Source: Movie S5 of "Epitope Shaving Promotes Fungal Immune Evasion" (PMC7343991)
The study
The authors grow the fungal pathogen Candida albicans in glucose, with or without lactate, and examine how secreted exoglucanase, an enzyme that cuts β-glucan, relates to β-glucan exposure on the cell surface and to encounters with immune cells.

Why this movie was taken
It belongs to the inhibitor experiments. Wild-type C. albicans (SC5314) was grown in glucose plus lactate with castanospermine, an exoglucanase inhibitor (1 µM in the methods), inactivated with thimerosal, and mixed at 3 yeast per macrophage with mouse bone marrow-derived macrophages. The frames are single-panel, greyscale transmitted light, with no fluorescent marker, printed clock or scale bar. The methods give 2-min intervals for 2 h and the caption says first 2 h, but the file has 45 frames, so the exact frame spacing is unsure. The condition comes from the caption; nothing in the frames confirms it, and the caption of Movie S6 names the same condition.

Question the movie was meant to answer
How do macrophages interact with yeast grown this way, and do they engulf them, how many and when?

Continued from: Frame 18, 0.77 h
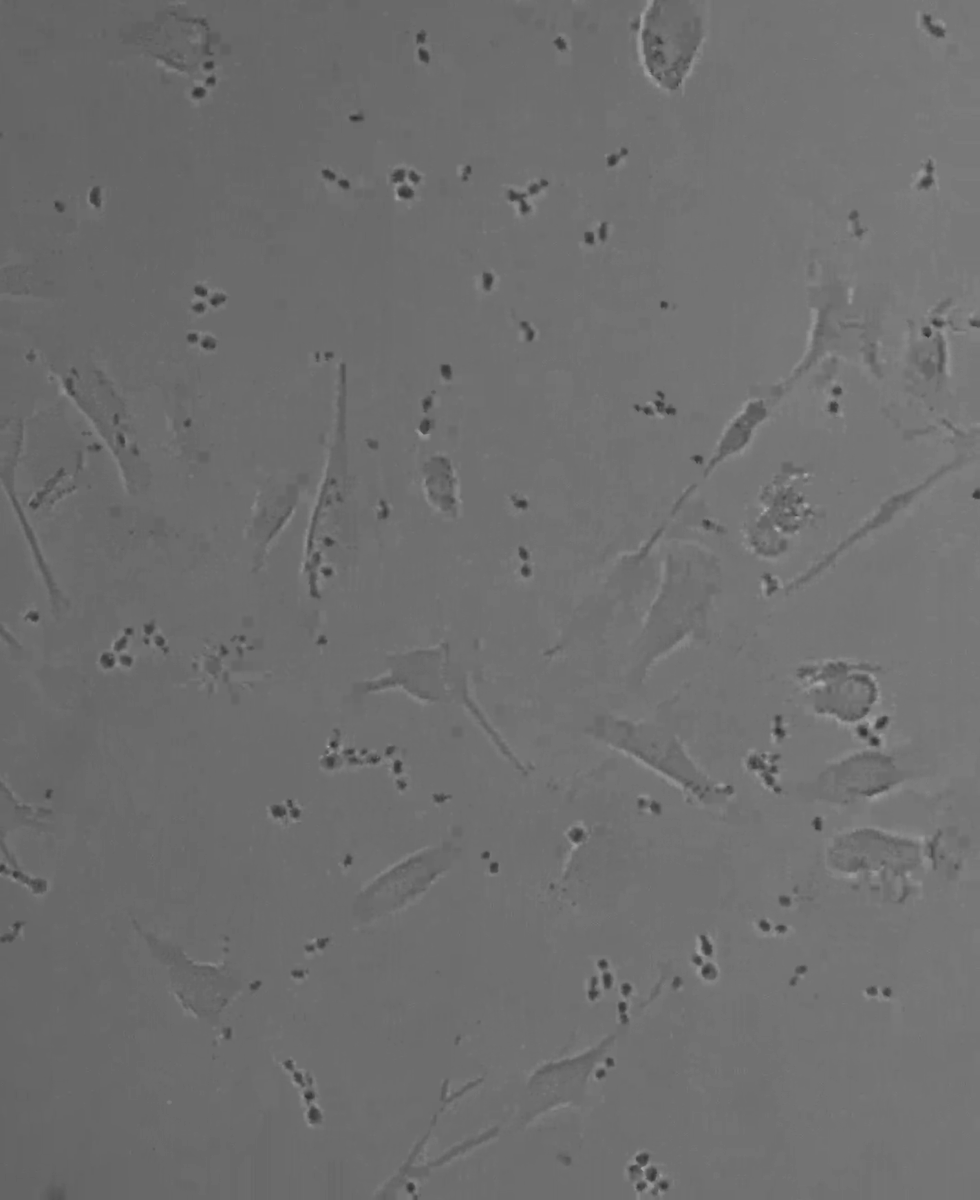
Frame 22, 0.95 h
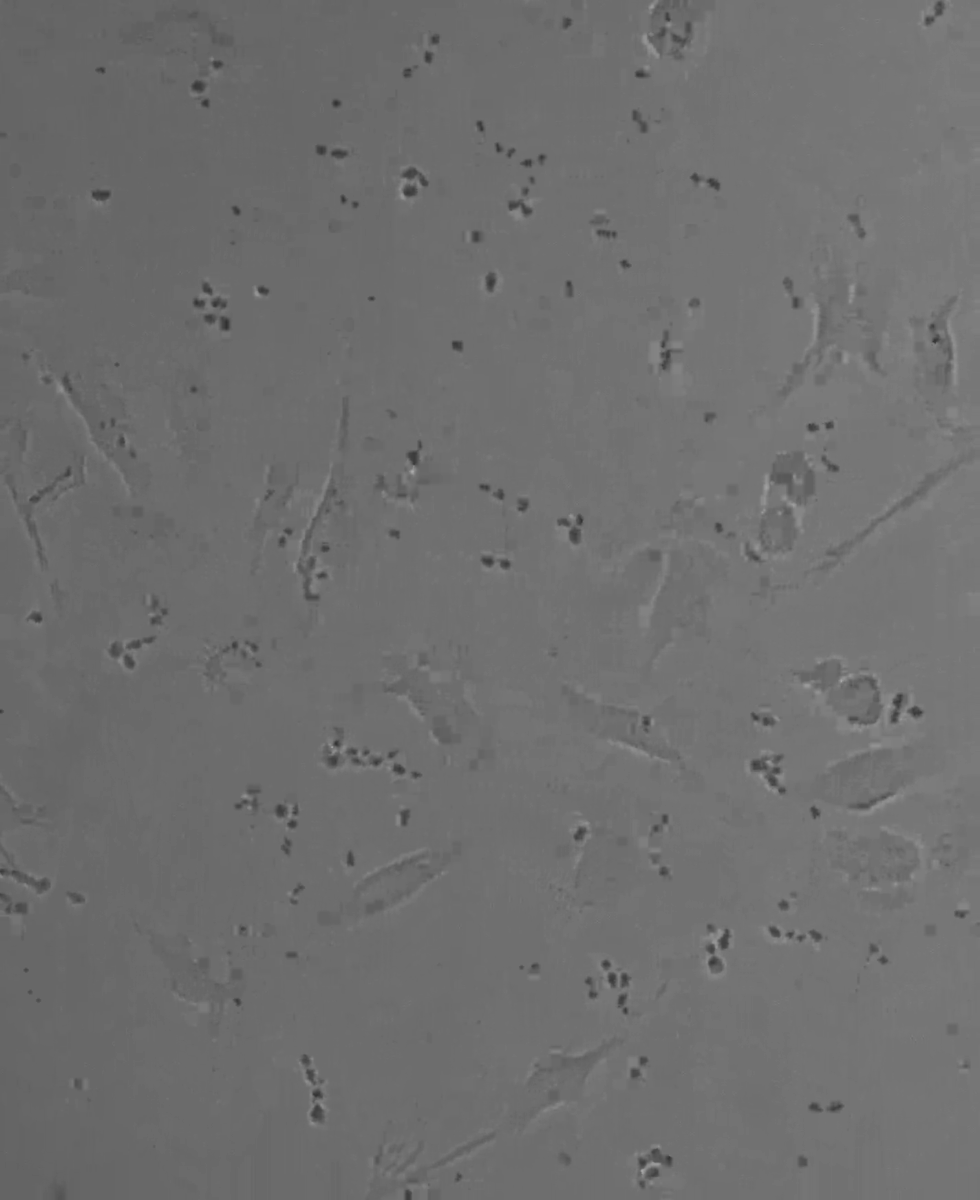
Tethering now becomes transport in the tapered macrophage that earlier towed yeast at its tip. A yeast pair passes from the narrow tip back along the cell's upper margin, moving several yeast lengths behind the tip as the tip itself retreats. It stays dark and distinct at that margin, so it is probably bound to the outer surface and carried rearward with flowing cortical actin, rather than already enclosed.

The granular, formerly fringed macrophage keeps a ruffled upper lobe and a rounder lower one, and the yeast group at the tip of a neighbour's long process comes to lie against its lower margin. That is capture without proven ingestion. The small oval macrophage becomes irregular against a yeast group that remains distinct.

The bipolar cell reels in its tail, then loses its compact outline beside the flat macrophage. Flattening onto its neighbour is possible, but the recording loses fine detail at this stage, so fading outlines here are weak evidence of cell change. The upper-border macrophage keeps dark bodies as it rounds against the field edge, supporting its earlier uptake. Many yeast remain free.

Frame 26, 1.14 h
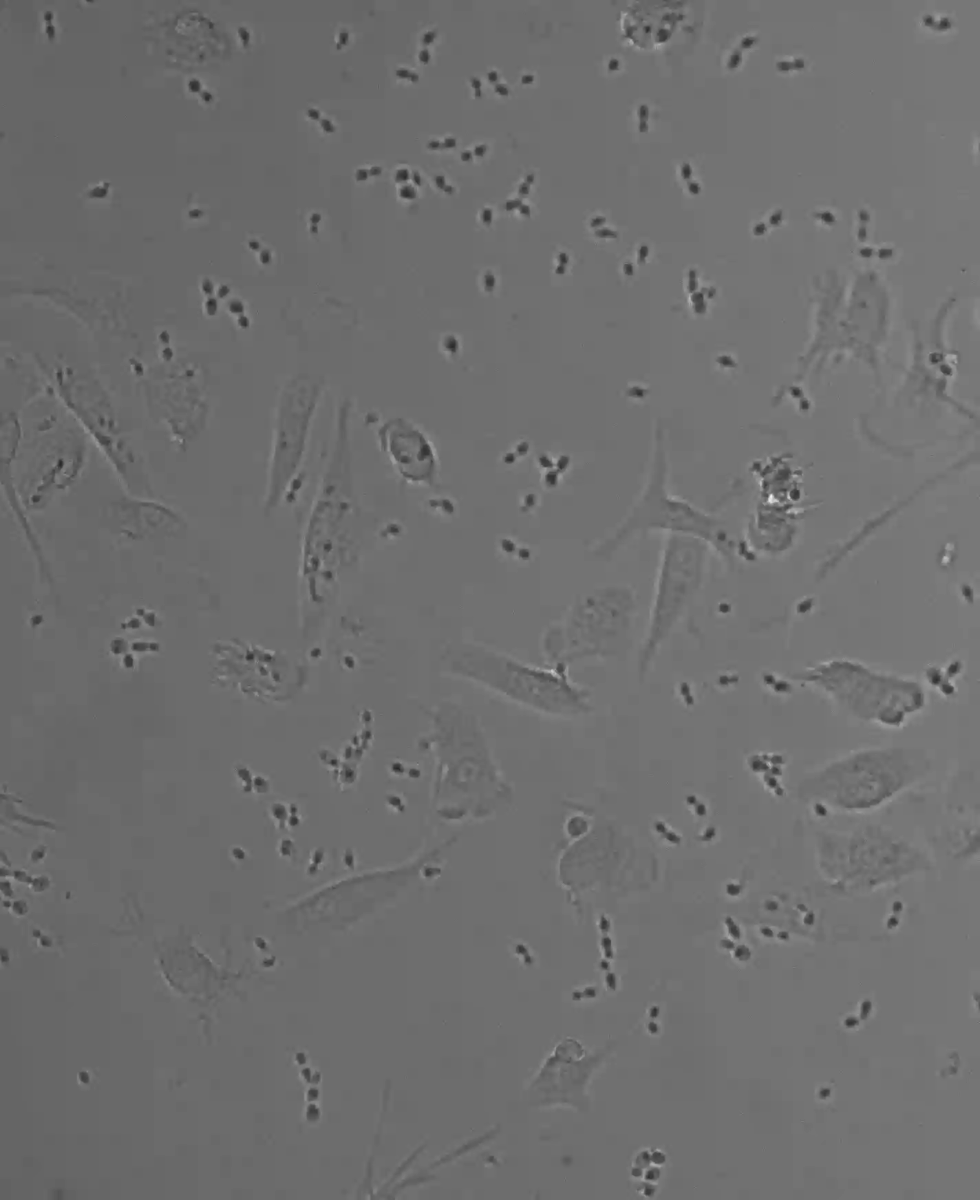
Contact is becoming probable ingestion in more macrophages. The small irregular cell that was pressed against a distinct yeast group compacts into a smooth oval with dark bodies inside, while only a small remnant stays at its tip. This fits phagosome closure followed by retraction of the membrane that surrounded the prey. On the tapered macrophage, the yeast pair carried back from the tip now protrudes from the upper margin, and the edge beneath it stands out sharply, so it is tightly bound but still outside.

On the flat macrophage lower down, the yeast at its margin now lies within a rounded rim, probably an enclosing cup or early phagosome; a clearer final image makes its timing uncertain. The spiky patch near the spindle cell shows four or five yeast among its radiating processes, so its yeast have stayed in contact.

The granular macrophage's upper lobe remains spiky, and an adjacent yeast is lost from view. Ruffling during capture is plausible, but blebbing from cell injury could look similar. The yeast group at its base remains outside. The upper-border macrophage still holds several dark bodies. Many yeast remain free.

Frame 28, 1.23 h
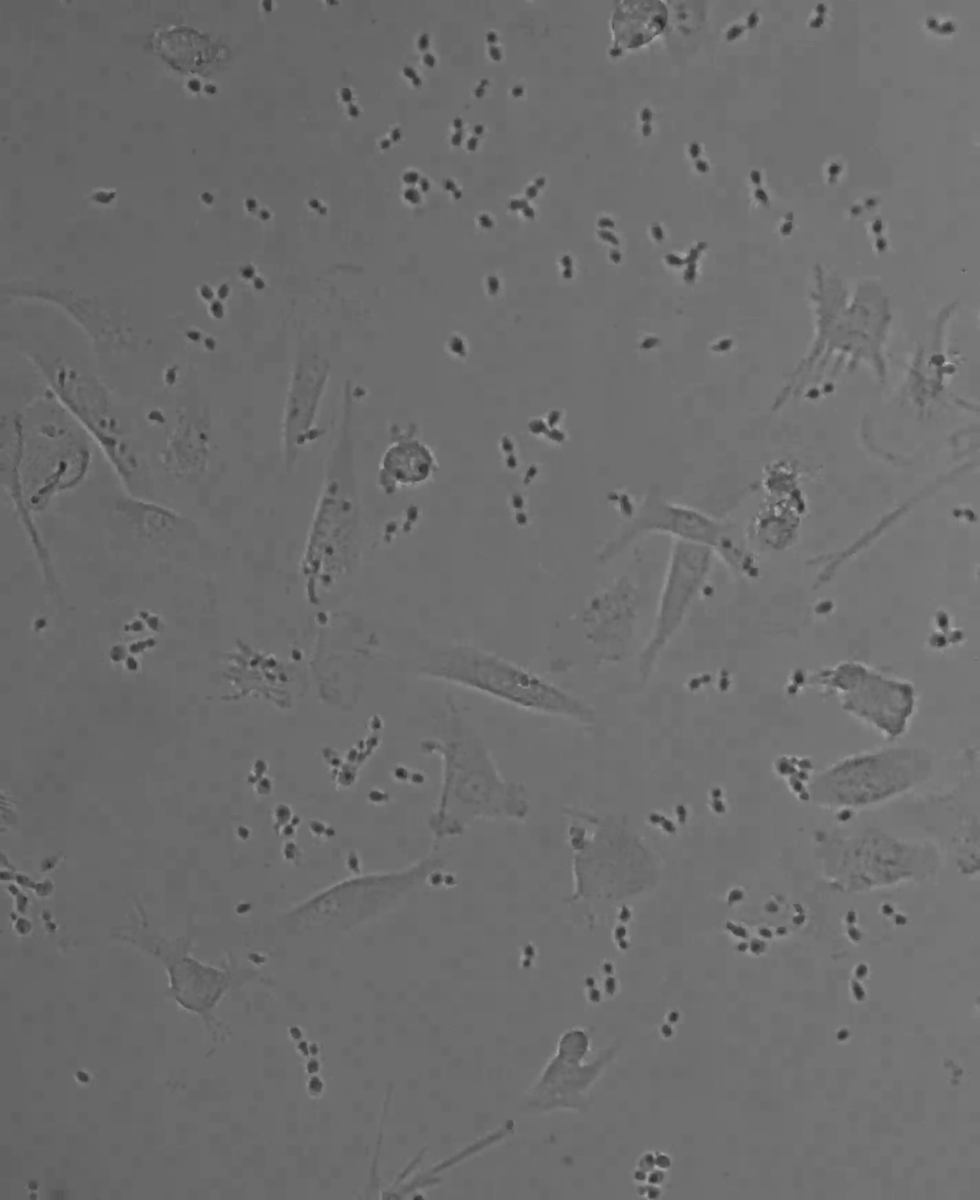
The tapered macrophage now appears to swallow the yeast pair it had carried along its edge. The pair first protrudes from the upper margin, then lies flush with it, and then sits wholly within the outline while the margin closes smooth beside it, all in about two recorded steps. That order is what receptor-driven membrane advance and phagosome closure would give, and it makes this one of the clearest sequences from tether to probable ingestion.

The compact oval cell rounds up and reels in its tail, keeping dark bodies inside as its margin frills, which supports its earlier uptake. The slim cell beside the spindle shifts forward and the yeast pair at its flank travels with it, favouring tethering without showing engulfment.

The flat macrophage weakens my early-phagosome reading: the smooth round rim gives way to an angular, ruffled corner, so the cup probably reopened or never closed. Its yeast may still be held there.

The star-shaped macrophage loses one arm, while its opposite process stays against the yeast group without ingesting it. In the two-lobed body, granularity spreads into the lower lobe as the upper one shrinks, and yeast-like bodies reappear at its side, so injury or strong ruffling fits better than ingestion. Many yeast remain free.

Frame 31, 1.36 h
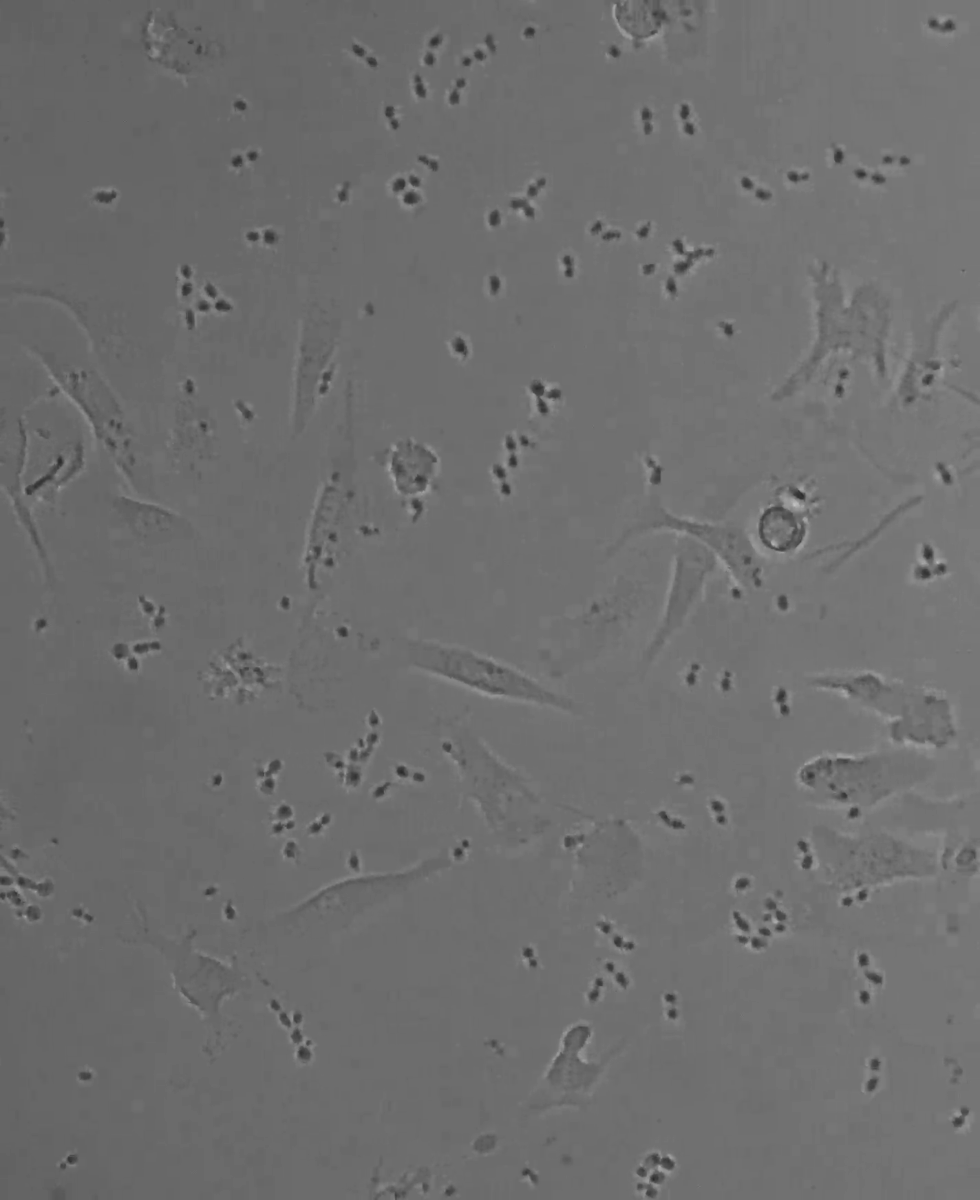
A macrophage now appears to take in a whole clump of yeast quickly. The smooth oval macrophage on the right first has the cluster at its tip. Then, within about one recorded step, its front swells over that position and the free clump disappears, while dark bodies pack the blunt front and spread a little rearward. Probably receptor engagement drove local actin extension around many adjoining yeast, followed by early inward transport. This rivals the best earlier uptake, although transmitted light cannot exclude yeast lying over or under the front.

The ruffled macrophage just above does the opposite: it stretches away, and the yeast at its tail end separate, so that tether was weak or reversible.

The two-lobed granular body draws together and becomes a smooth, sharply outlined sphere, leaving spiky remnants and a yeast outside. Loss of adhesion or injury fits best, though rounding for division is possible; this argues further against ingestion there. Many yeast remain free.

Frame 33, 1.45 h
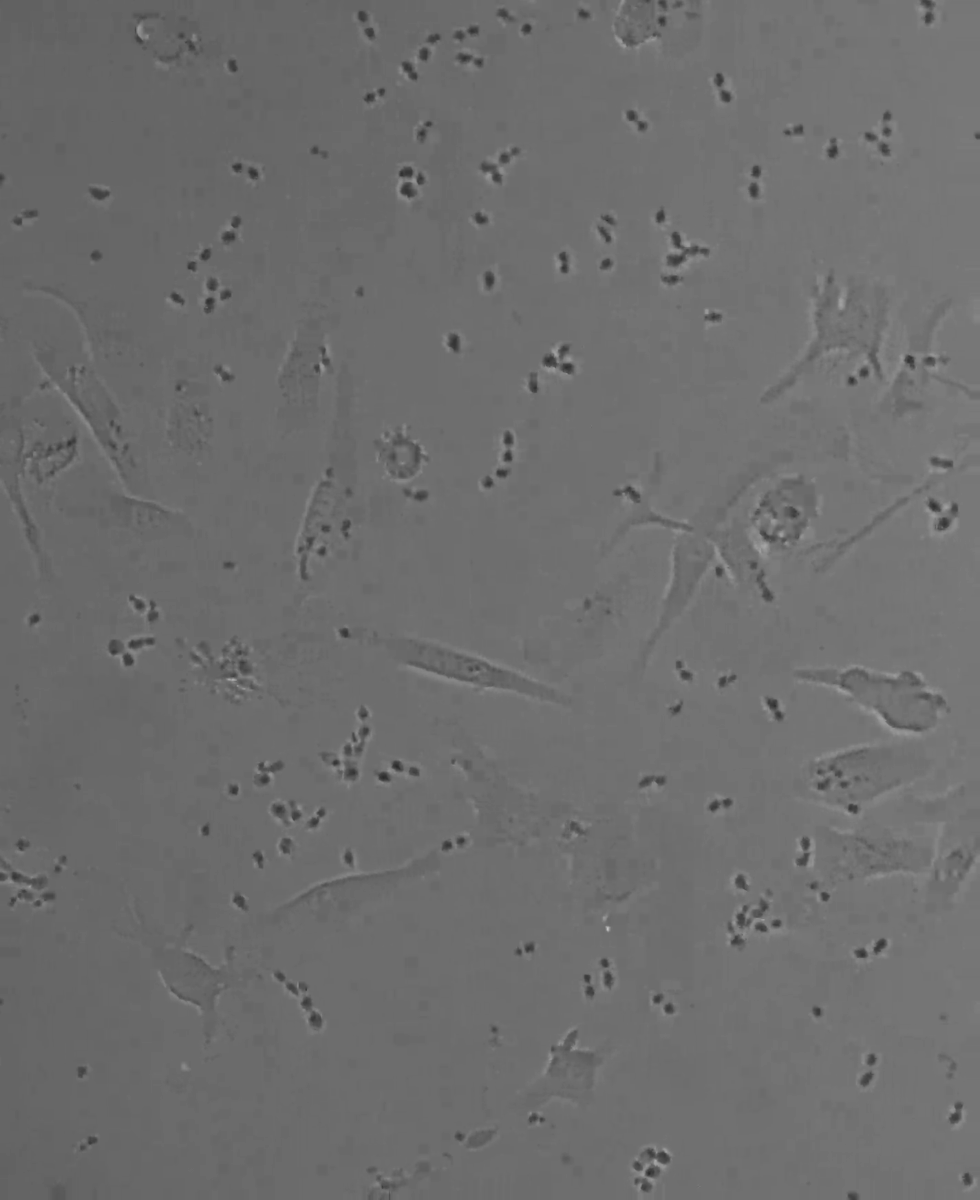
The macrophages are consolidating captured yeast, and the best uptake candidate now looks stronger. In the smooth oval macrophage on the right, the dark bodies packed at the front resolve into a discrete, yeast-sized group slightly behind the margin. The cell body spreads and loses its sharp rim while they stay together. This fits phagosomes moving inward as the front relaxes, although a neighbouring yeast at its flank remains outside.

The sphere does not stay round: after a brief, uneven intermediate it becomes a broader, granular cell with dark bodies in its outline, and the nearby yeast is no longer clearly separate. Respreading, possibly over that yeast, is plausible, so I spoke too firmly against ingestion; lysis and collapse remain possible.

Capture is still reversible. The yeast pair below the flat macrophage shifts along its margin and away, weakening my idea of firm holding. The compact oval cell shrinks onto radial fibres, probably by cortical contraction, with a yeast pair still outside. Many yeast remain free.

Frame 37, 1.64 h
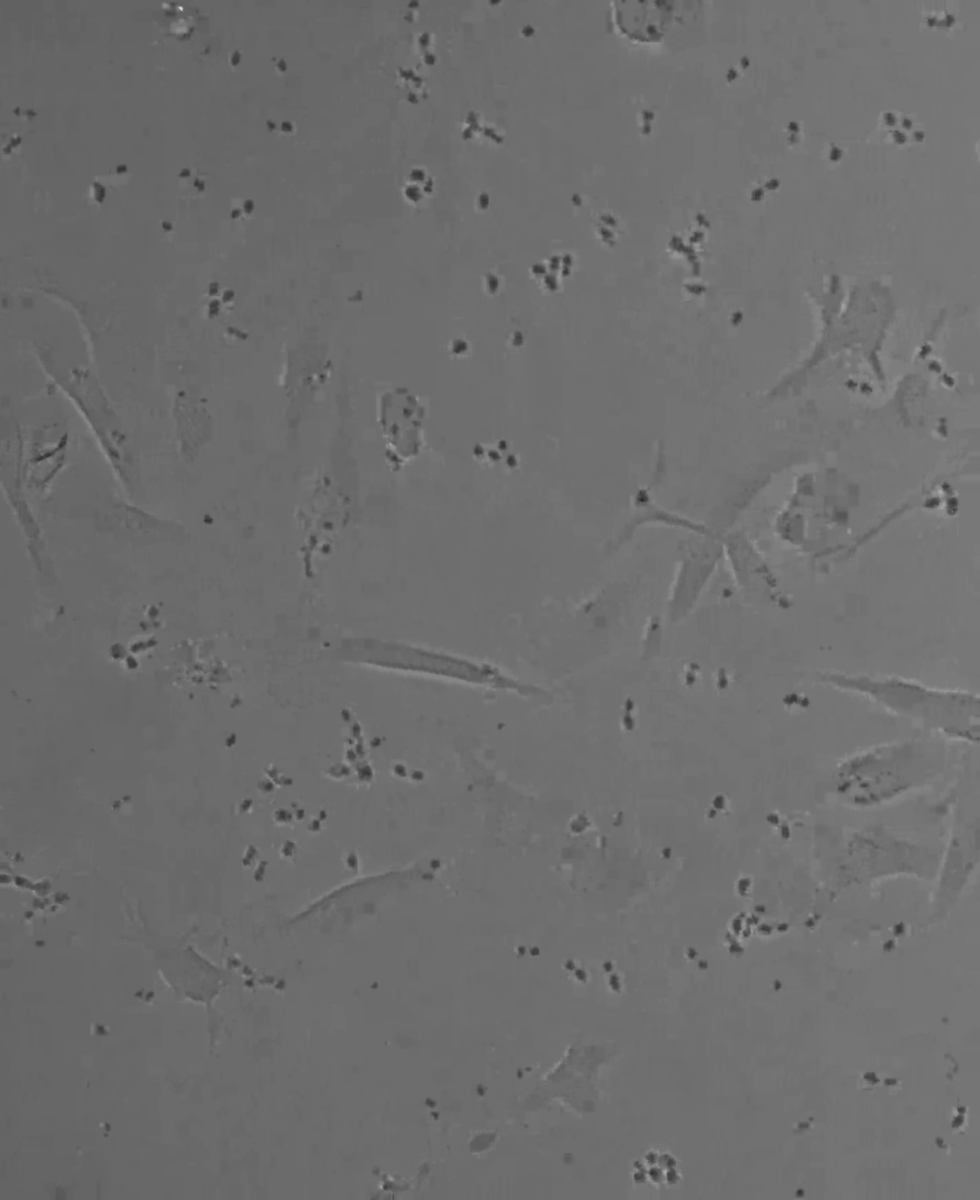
The macrophages are holding or gathering more yeast, and retained cargo now separates better from passing contact. The smooth oval macrophage on the right draws its front back, and its group of dark bodies travels with it, as expected of phagosomes rather than yeast resting on the dish. The yeast at its flank is met by a bulging margin and is then no longer distinct outside, while further bodies appear in that bulge, so it was probably taken in as well.

The compact, radially fringed cell stays round, then quickly elongates into a smoother body with dark bodies inside. Its neighbouring yeast pair is now pressed against its lower end, which is capture without proven ingestion.

The star-shaped macrophage keeps a short yeast rod at the elbow of its bent arm, where the rod tips upright but does not enter. The tapered cell just below it meets a yeast with its tail, then retracts, leaving that yeast in an apparently detached remnant. A chain comes up against the spiny lower-left cell, by tethering or drift. The granular cell flattens further, so respreading and collapse remain unresolved. Many yeast remain free.

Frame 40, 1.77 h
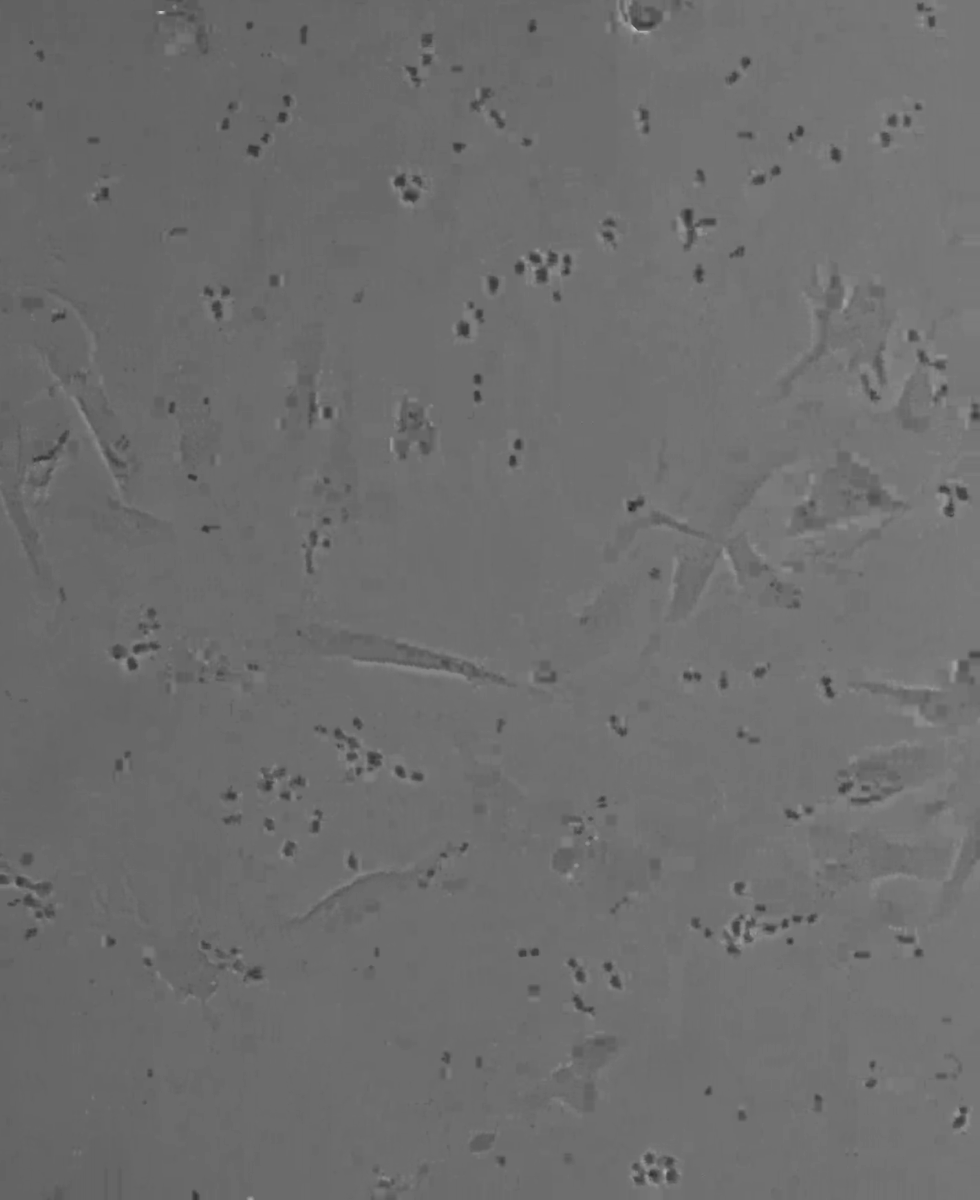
The star-shaped macrophage is probably loading its lower foot. A single yeast just beneath this arm touches its tip, reaches its margin and is then no longer distinct outside, while several dark bodies that once lay along the arm now sit faintly within its outline. Membrane spreading over a bound row would explain this, though yeast beneath the arm could look similar. At the elbow of its other arm the short yeast rod only tips over and stays in place, so that contact is durable but not productive.

The granular macrophage becomes angular and pushes a tapered point toward a yeast group, with dark bodies kept inside. This favours respreading over lysis, but fine detail is poor and its dark bodies are not proven yeast. The long process beside it thins without disappearing, and the yeast group at its far end stays put.

A yeast pair below the multi-armed macrophage at the upper right swings against one of its arms, by tethering or drift. The smooth oval macrophage on the right retains its cluster of dark bodies, still the best uptake candidate. At the lower left, the chain swings to lie along the spiny cell's margin without visible entry. Many yeast remain free.

